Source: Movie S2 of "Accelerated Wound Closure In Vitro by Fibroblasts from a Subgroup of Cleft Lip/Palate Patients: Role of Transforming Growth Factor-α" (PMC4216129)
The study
The authors grow primary fibroblasts from lip tissue of infants with cleft lip/palate, taken during surgical closure of the lip at three months of age, and from foreskin for comparison. They scratch confluent monolayers with a cut pipette tip (wound about 1 mm wide), measure wound closure, and ask whether strains from different donors differ and what might underlie this.

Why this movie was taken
It shows one cleft lip/palate strain, LP, imaged live after scratching; a companion movie shows another cleft strain. No drug or growth factor is mentioned for it. The image is a single transmitted-light panel in grey, with no fluorescent marker. It was filmed with a 10x objective at 37°C and 10% CO2. The caption says 24 hours; the methods say one image every 2 min, but the file has only about 290 frames, so the interval between frames is unsure. No clock or scale bar is visible.

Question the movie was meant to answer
How do individual cells of this strain behave at the wound margins and in the wound area over time, including how far and how directly they move and whether they divide?

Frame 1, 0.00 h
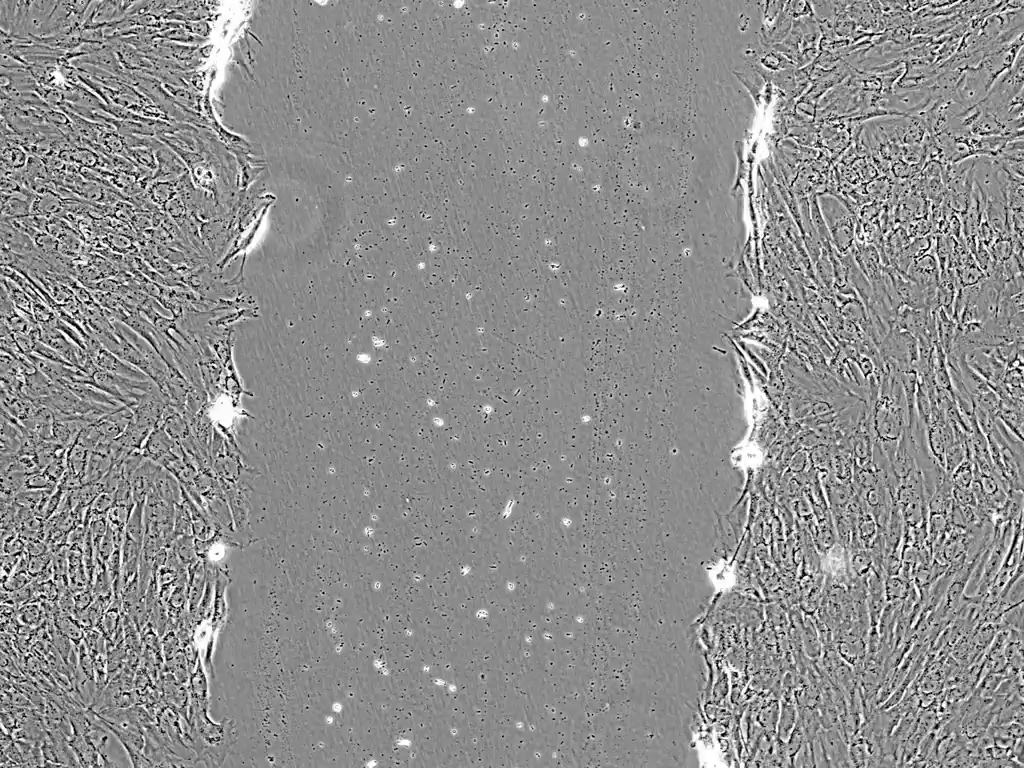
These are primary lip fibroblasts from an infant with cleft lip, contractile connective-tissue cells that at confluence pack side by side, align into swirling bundles and restrain one another's movement. In other fibroblast cultures, a scratch removes that restraint on one side. Margin cells then polarise, push actin-driven lamellipodia into the free space, grip it through integrin adhesions and pull their rear forward with actomyosin. Because fibroblasts hold each other only loosely, they usually invade as individuals rather than as an epithelial-like sheet. Closure therefore depends on each cell's speed and directional persistence, with division possibly adding cells; this movie tests those contributions in strain LP.

Here the wound is fresh and migration into it has not begun. Behind both margins the monolayer is dense, with elongated cells in locally aligned patches and many visible nuclei. The gap holds no spread cells, only small particles and remnants, probably left by the scraped cells. Along the margins, phase-bright ridges and rounded clumps show thick, poorly spread material, probably cells torn loose and retracted or folded back by the tip as their tension was released. Many border cells lie along the edge; a few thin, pointed processes reach the gap, but these could be retraction remnants as easily as new protrusions, and no broad lamellipodia are evident.

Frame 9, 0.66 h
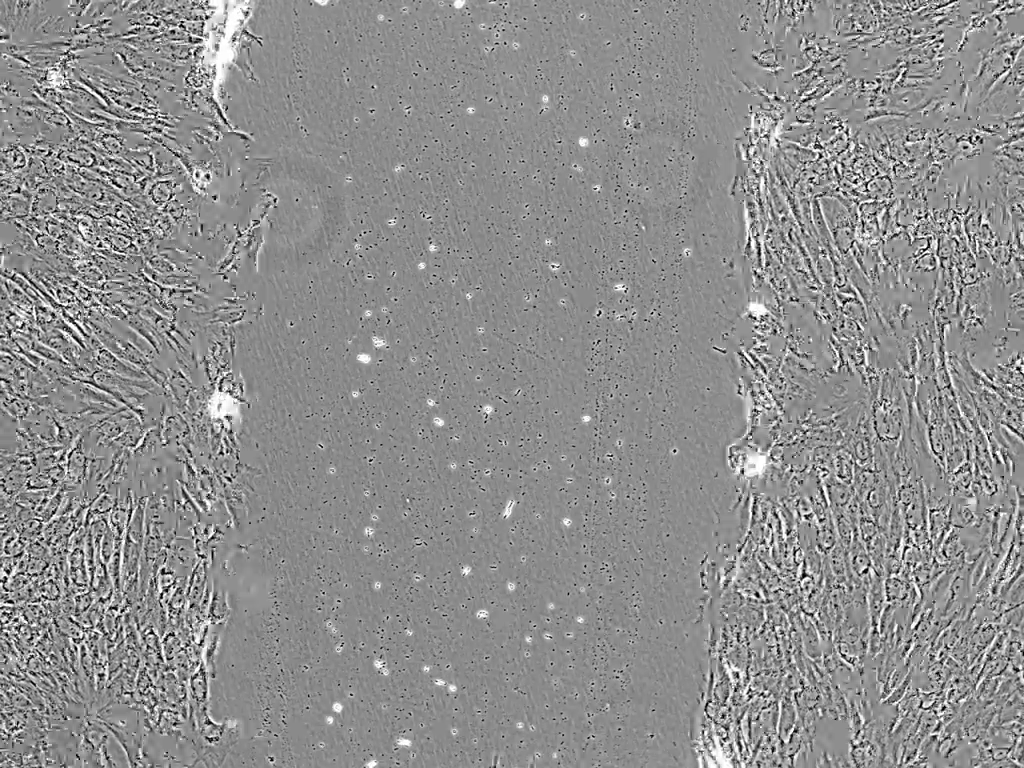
The margin cells are recovering from the scratch: they are re-spreading and settling back onto the dish rather than migrating yet. The thick, phase-bright ridges thin and dim progressively along much of both edges. On the right margin, one rounded clump loses its brightness and flattens almost completely, while the clump above it stays bright but pushes out a small ruffled lobe toward the gap within the first quarter hour. Low on the left edge, a rounded cell opens into a tapered body by 0.25 h and has flattened by 0.50 h. This suggests that much of the folded material was living cells, which probably re-form integrin adhesions and extend actin-rich ruffles as their contracted cortex relaxes. Recovery is uneven: the thick ridge high on the left margin and a clump lower down remain raised.

The margins have barely advanced, and no cell has entered the gap. No division is clear. The smooth patches appearing within the monolayer are compression loss, not cells retracting.

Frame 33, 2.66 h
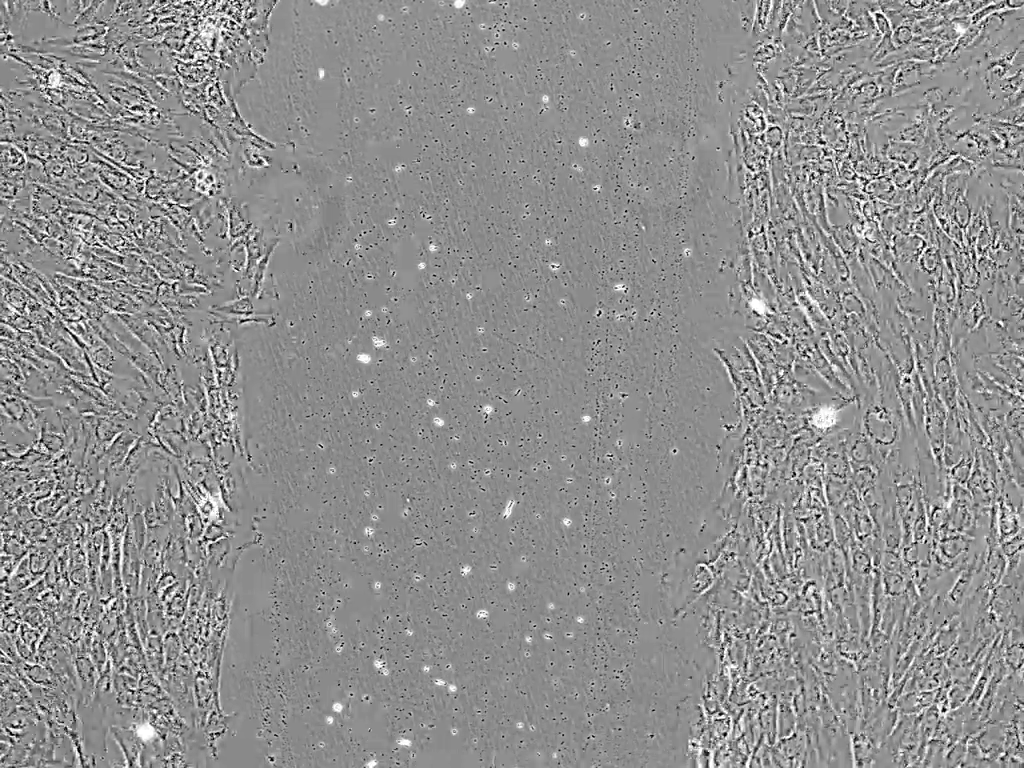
The margin cells have largely finished re-spreading and are starting to polarise toward the gap, while a first fibroblast behind the edge rounds up, probably for mitosis. The thick ridge high on the left and the clump below it, still raised earlier, thin out over about the first hour. The upper ridge becomes spread cells reaching further into the wound, which strengthens the idea that the folded material was mostly living.

Leading cells then emerge unevenly. Midway along the right margin a rounded lobe pushes out, narrows to a point and is replaced by slender cells angled into the gap. Lower down, one cell stretches well ahead of its neighbours, and on the left a few cells turn across the edge. Actin-driven protrusion and new adhesions probably power this, while neighbours lying along the edge advance little. No cell has clearly broken free.

Behind the right margin, a cell that is still spread at 1.99 h draws itself in at 2.08 h and is a bright sphere on a thin tether by 2.16 h. A cell drawing in where it lay is not a clump settling, and the speed suits mitotic entry, when adhesions come apart and the cortex tightens; it is still round at 2.66 h, so cleavage has not been seen. A cell at the left margin begins to draw in by 2.66 h.

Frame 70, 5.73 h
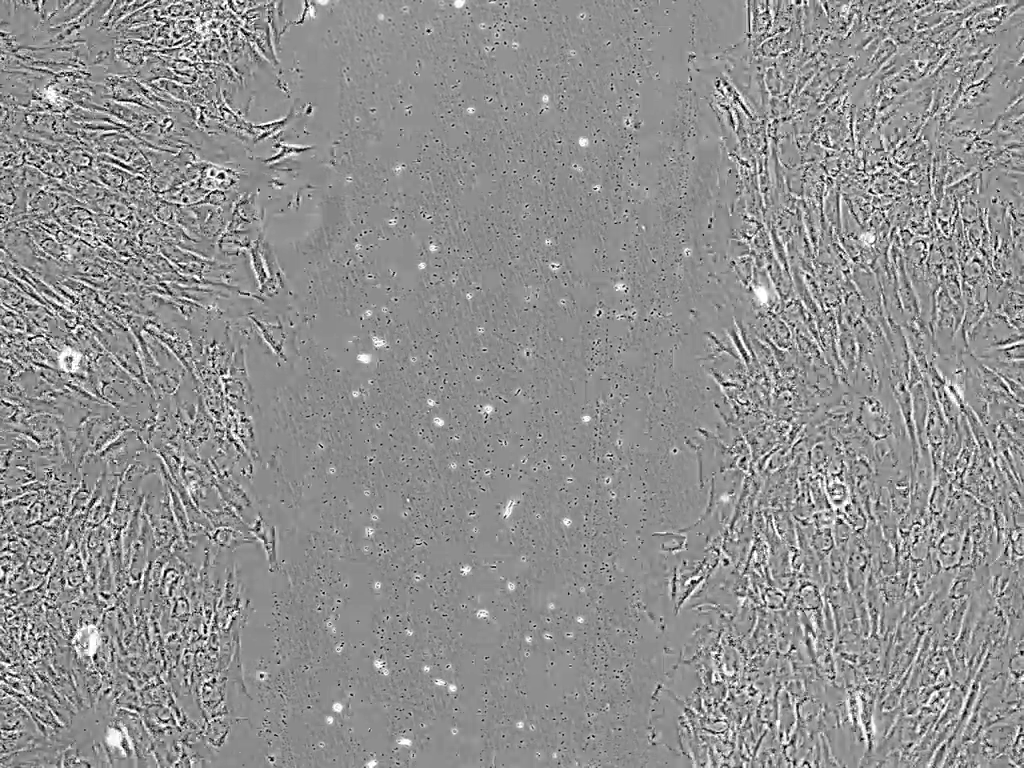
The cells are now doing two things at once: border fibroblasts edge into the gap singly, and others divide, including at the wound margin itself. Low on the left edge, a border cell is spherical by 2.82 h, lengthens by 3.16 h, shows two dark-centred bodies at 3.40 h and re-spreads as two cells by 3.57 h. Higher on that edge, a spread leader contracts within about five minutes at 3.74 h, looks lobed at 4.24 h and leaves slender parallel profiles by 4.40 h. Behind the right margin, the cell that rounded earlier is drawn out from 2.82 h and re-spreads as paired profiles by 3.16 h; low on that side, one rounded at 5.23 h is lobed at 5.65 h and paired by 5.73 h. This order fits mitosis and cytokinesis. Bodies that stay bright for hours, at the lower left and the right margin, are probably dead or loosely attached cells.

Outgrowth is slow and poorly directed, leaving about nine-tenths of the starting gap open. High on the left edge, slender cells reach further into the wound. Lower down, a cell that pointed across the edge swings obliquely along it, probably as competing lamellipodia and pull from attached neighbours reset its polarity. On the right, leaders advance similarly, while the centre stays empty.

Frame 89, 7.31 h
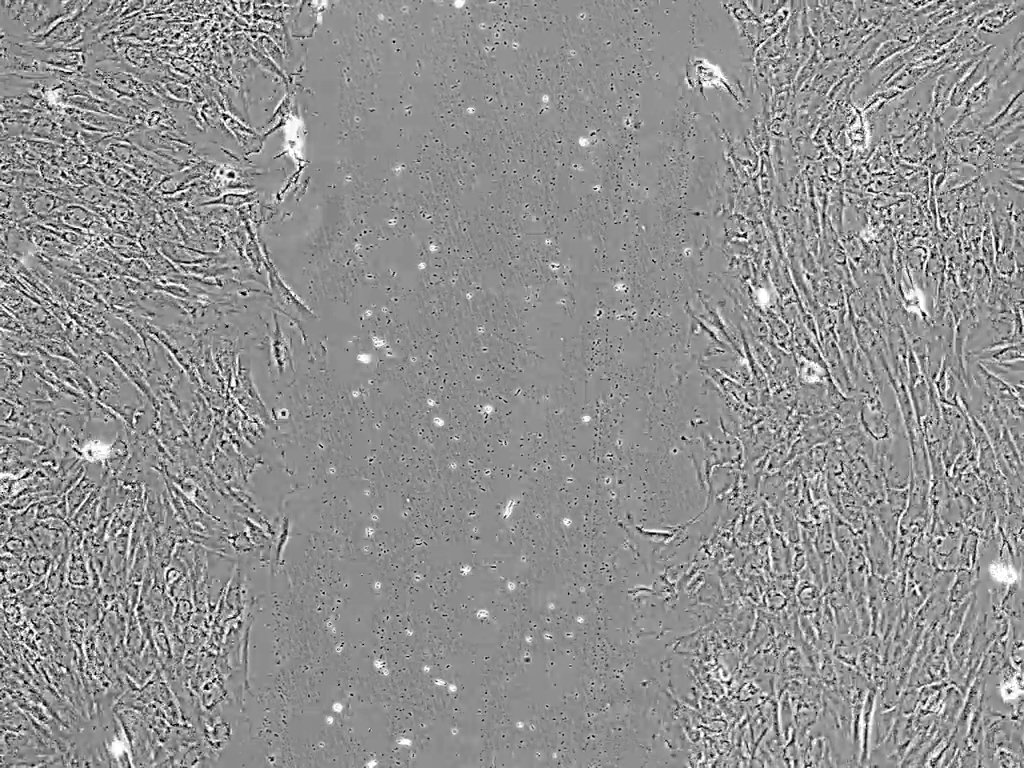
Cell rounding, probably for division, continues at the wound margin as well as in the monolayer, and it now takes one of the foremost leaders. High on the left edge, a splayed leading cell contracts within about five minutes, at 6.64-6.73 h, into a bright body with a thin tail, rounds further by 7.06 h, then lengthens along the edge by 7.31 h. This suits mitosis: adhesions disassemble, cortical actomyosin rounds the cell, and retraction fibres tether it. Cytokinesis is unproven, and detachment or death remains possible. A right-margin leader rounds similarly by 7.31 h, and several bright bodies appear in the monolayer. Rounding probably halts these leaders' migration for a while.

Other leaders keep protruding. Below the rounded left cell, slender cells lengthen obliquely into the gap, while the next cell down swings along the edge with little gain. Low on the right, one cell moves outward trailing a long, thin process, probably a rear still held by adhesions or neighbours, and its neighbour follows. The centre remains empty, so neither protrusion nor possible division has yet closed much wound.

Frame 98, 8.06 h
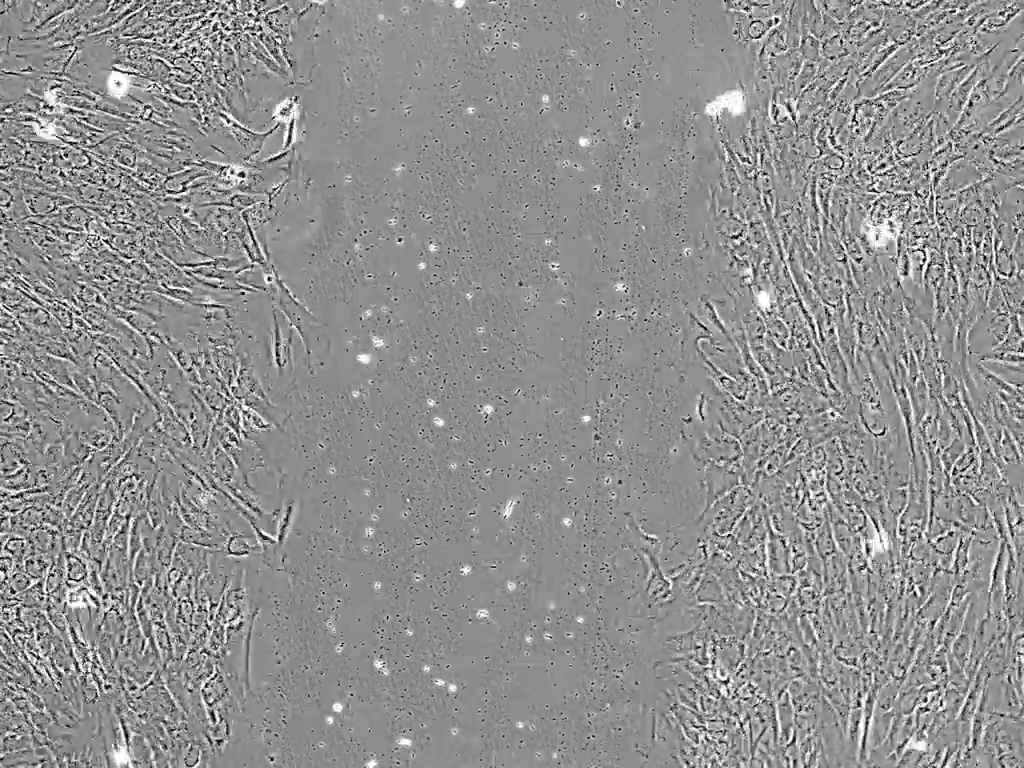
Fibroblasts are dividing again at the wound margin, this time among its leaders. The right-margin leader that was rounding at 7.31 h becomes a compact sphere by 7.47 h, lengthens by 7.81 h and is two-lobed by 7.97 h. This sequence fits an actomyosin ring pinching the cell in two; its lobes remain rounded, so neither daughter has yet resumed migration.

The monolayer divides too. Behind that margin, a cell rounded until 7.64 h gives way by 7.81 h to narrow, paired profiles, probably daughters re-forming adhesions, while the cell just above rounds and becomes lobed by 8.06 h. High on the left margin, the rounded leader flattens by 7.56 h into an upper spindle and a lower forked body; these soon look continuous, so its division remains uncertain. Its speckled neighbour, which had lain beside it throughout, then draws in from 7.89 h and is bright by 8.06 h: a second cell rounding, not the first one returning.

Migration gains little meanwhile. The low right leader loses its long trailing process and turns from across to more along the edge, perhaps as its protrusions compete. The gap's centre stays empty.

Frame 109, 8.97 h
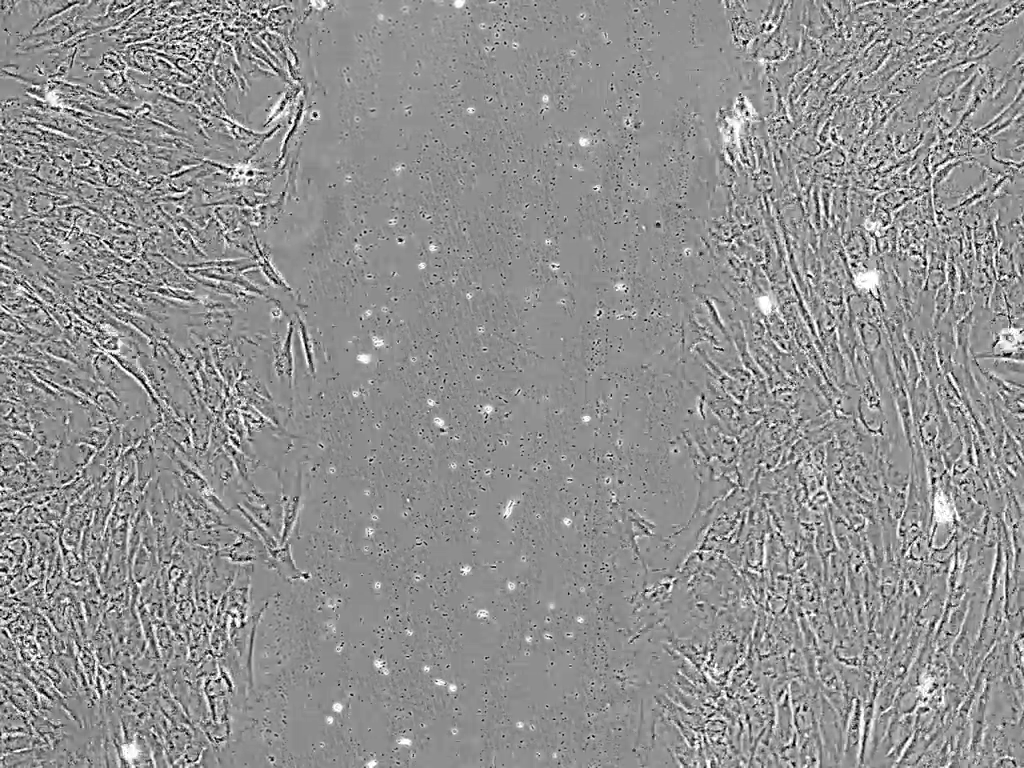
The fibroblasts are completing one round of divisions while others begin, and the clearest daughters are now re-attaching. The two-lobed cell on the right margin stays bright until about 8.5 h, then stretches into two parallel, dimming profiles by 8.97 h. This confirms the division suspected earlier and suggests that each daughter is rebuilding adhesions and stress fibres. Both lie along the margin, like their neighbours, so division has not yet directed them into the wound.

Within the left monolayer, a rounded cell lengthens by 8.39 h, becomes lobed and flattens by 8.80 h. The lobed cell behind the right margin spreads sooner, by 8.39 h. New bodies round up nearby and further down that side by 8.80 h, probably entering mitosis. High on the left margin, the leader's speckled neighbour lengthens at 8.39-8.55 h and settles into two bodies in line by 8.80 h, so it has probably divided.

Migration remains modest: low on the left a cell extends a thin tip into the gap, and low on the right thin processes reach outward. The centre stays empty.

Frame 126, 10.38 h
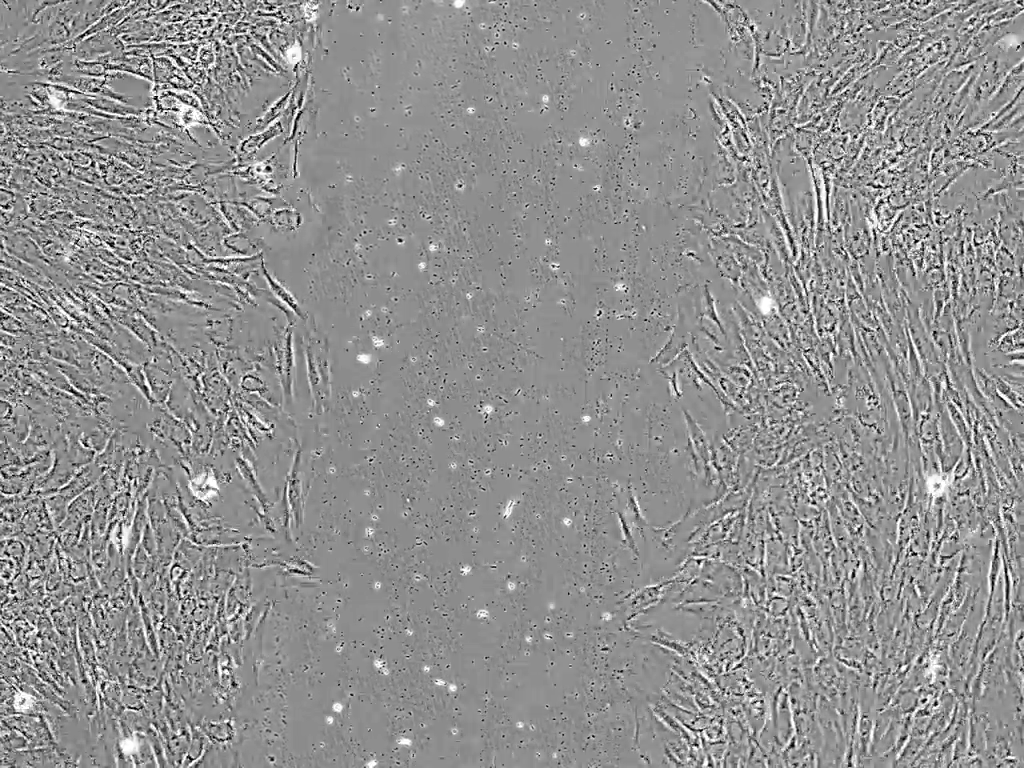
The monolayer is still cycling while more border fibroblasts turn protrusion into real outgrowth. Deep behind the right margin, one cell gives a nearly complete division: it is rounded at 9.47 h, elongated and lobed by 9.63 h, and flattened among its neighbours by 9.88 h. Another, rounded at 8.97 h, leaves narrow paired profiles by 9.22 h. New cells round up on both sides by 10.38 h, including one high on the left edge, probably entering mitosis. The bright body just behind the right margin persists throughout, as expected of a dead or loose cell.

The right margin's confirmed daughters are now slender and well spread, but still run along the edge. Elsewhere, midway along that margin, slender cells extend into the gap behind thin processes. Lower down, two narrow parallel profiles stand ahead of the border, perhaps nearly detached. The left edge advances less, with cells mostly lying along it. So migration, not daughters crossing the edge, accounts for most visible gain; the centre remains empty.

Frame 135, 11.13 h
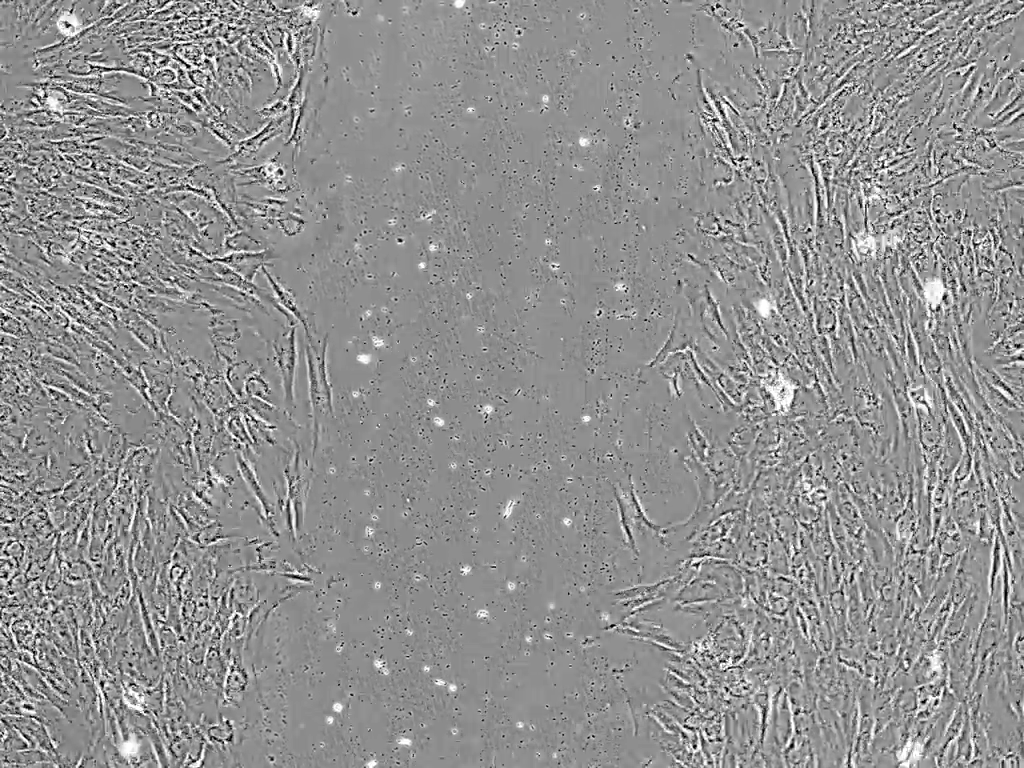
The fibroblasts pass through a cluster of divisions on both sides, while migration adds little. On the left, three cells already rounded behind or at the edge, including the one high on the margin, flatten by 10.80-11.13 h. The lower of these becomes lobed before it disappears among its neighbours, as expected of cytokinesis and re-spreading. Deep on the right, a rounded cell gives way to parallel profiles by 10.80 h. Above it, another becomes two-lobed by 10.88 h. Nearer the edge, one cell rounds and elongates again within about half an hour, so its division is likely but unproven.

New cells replace them: one just behind the right margin draws in its processes from 10.80 h and is compact by 11.13 h, probably as its adhesions disassemble for mitosis.

The two slender profiles low on the right now appear joined to the border by a thin, curved process, which weakens my suggestion that they were nearly detached. On the left, a margin cell lengthens along the edge rather than across it, and the centre stays empty.

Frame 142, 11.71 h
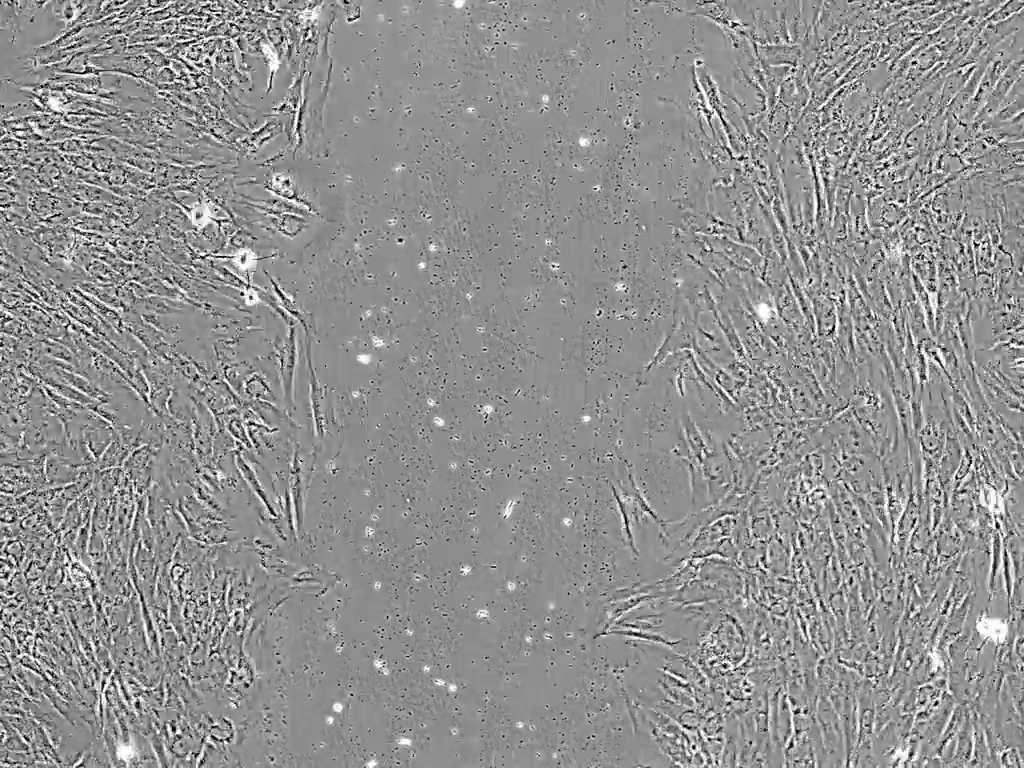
Divisions still dominate over migration, with a fresh group of fibroblasts entering mitosis beside the left wound edge. There, one cell draws itself in from 11.54 h and is compact by 11.71 h, still tethered by thin processes that are probably retraction fibres; a neighbour deeper in rounds within the last few minutes.

Deep on the right, a cell completes the sequence quickly: it is spherical at 11.29 h, drawn out and bright at 11.46 h, and narrow, flattening profiles by 11.71 h. This fits anaphase elongation, cytokinesis and re-spreading along the local bundle. The rounded cell above it also flattens, while two more round up further down.

The cell that drew in its processes just behind the right margin lengthens to about twice its width by 11.21 h, parts into two unequal bright masses by 11.29 h and has flattened among its neighbours by 11.46 h. This makes mitosis likely.

The slender pair low on the right barely moves as its curved process fades, perhaps through thinning or release. High on the left, a slender cell shrinks into a small bright spindle. Left leaders still lie along the edge, and the gap's centre remains empty.

